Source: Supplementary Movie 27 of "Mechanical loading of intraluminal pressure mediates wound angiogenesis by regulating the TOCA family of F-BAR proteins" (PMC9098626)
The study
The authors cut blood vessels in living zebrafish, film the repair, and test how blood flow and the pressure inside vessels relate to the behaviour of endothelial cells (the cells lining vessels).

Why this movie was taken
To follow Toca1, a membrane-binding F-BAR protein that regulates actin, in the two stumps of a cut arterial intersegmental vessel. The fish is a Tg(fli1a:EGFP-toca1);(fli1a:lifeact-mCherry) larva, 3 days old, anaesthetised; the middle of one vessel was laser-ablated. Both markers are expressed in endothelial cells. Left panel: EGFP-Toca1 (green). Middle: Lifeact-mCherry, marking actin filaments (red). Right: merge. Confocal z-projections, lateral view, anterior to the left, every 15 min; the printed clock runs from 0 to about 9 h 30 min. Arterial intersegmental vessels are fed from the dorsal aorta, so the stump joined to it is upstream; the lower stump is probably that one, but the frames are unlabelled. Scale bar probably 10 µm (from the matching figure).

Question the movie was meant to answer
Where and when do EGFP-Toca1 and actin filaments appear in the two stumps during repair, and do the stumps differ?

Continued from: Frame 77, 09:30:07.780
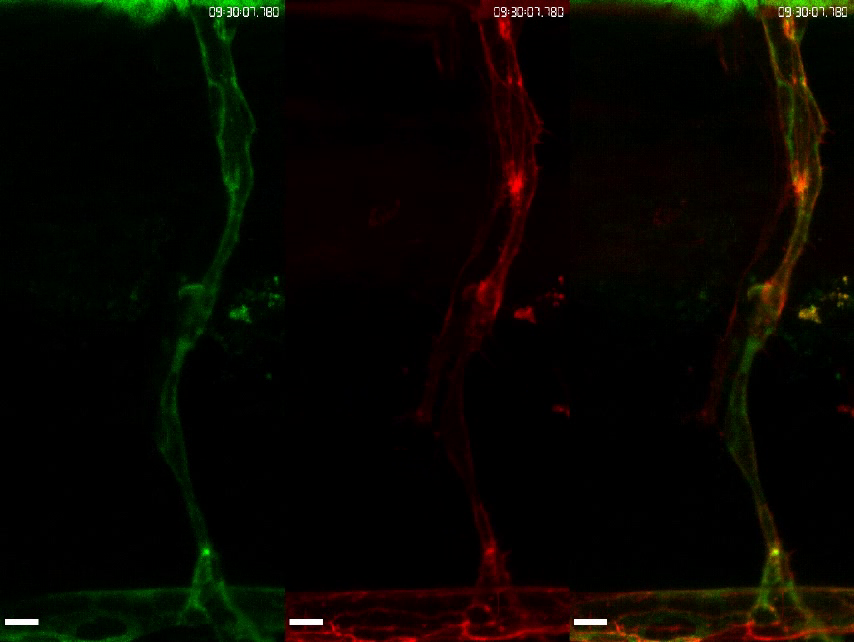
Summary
After the cut, endothelial cells rebuild the vessel by using actin to push out processes, then bringing cell body and membrane up behind them. From 0:00 to about 2:30 both stumps mostly reshaped: the upper one built a Lifeact-dense cone, and the lower, probably aorta-fed, one widened and then tapered. Between 2:45 and 3:00 the lower stump pushed out a thin actin-rich process, gaining about 11 µm at once; this became a broader, Toca1-filled front by 5:30 and then made little headway. The upper stump inched forward with short filopodia until 5:30, while the tube behind it widened from about 9 to 13–14 µm, then elongated about 17 µm to reach the bright fragment by 6:45. Its tip formed a foot, thickened by 8:30 and spread beside and below the fragment by 9:30, leaving an apparently continuous cord. Measured against the fragment, the upper stump gained roughly 45–50 µm and the lower about 25 µm. Higher pressure could restrain an upstream stump, but neither pressure, flow, a junction nor a reopened through-lumen is visible.

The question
Partly answered. In the upper stump, Toca1 and Lifeact overlap in the walls from 0:00 and near the advancing tip at 3:00–3:30 and 4:30–4:45. During elongation Toca1 follows along the shaft while Lifeact outreaches it (6:45), and by 9:30 both mark the shaft and foot. In the lower stump, Toca1 outlines the tube throughout, with Lifeact weaker and patchy; both gather as puncta in its process at 3:15 and near its end at 6:45. The stumps therefore differ mainly in actin and late advance. Toca1 enrichment at tips is intermittent. Lifeact fades by about a third and Toca1 by about a quarter even in the uncut aorta, so late dimming in either stump is not by itself loss of protein. Clipped display brightness in the upper stump, unequal transgene expression, one vessel and 15-minute sampling prevent showing that Toca1 recruits actin or that flow causes the difference.

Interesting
First, the Lifeact-positive, Toca1-poor column beside the lower stump starts from a horizontal arm about 50 µm above the aorta, probably at the horizontal myoseptum, and thickens upward beside the repairing vessel by 9:30, along a faint strand visible early on. The arm's disappearances coincide with specimen shifts and are not evidence of retraction. It may be a lymphatic sprout: lymphatic cells normally leave the myoseptum along arterial intersegmental vessels, and continue to migrate when the arterial cells are ablated but mural cells remain (PMC9042226); moderately sure. A lymphatic reporter such as lyve1b, and filming uncut vessels, would test this.

Second, a dense Lifeact mass behind the upper front halves in area as the process elongates (5:30–6:45), moves about 3 µm toward the gap by 7:15, then persists. It could be contractile actin pulling the cell body forward, or a cell–cell contact; low confidence. Myosin and junction reporters, with brief myosin inhibition, would separate these.

Third, Lifeact appears under the fragment at 7:45, encircles a dark space there around 8:30, and gives way to the upper foot by 9:30. Endothelial cells may wrap or take up debris, or close a transient pocket where the two fronts meet; low to moderate confidence. Another cut vessel (Supplementary Movie 25) forms a similar rounded, actin-lined swelling as its fronts meet, below a cap that it leaves beside the tube. Faster imaging with single-cell membrane labels, a lysosome marker and a macrophage reporter could distinguish these.

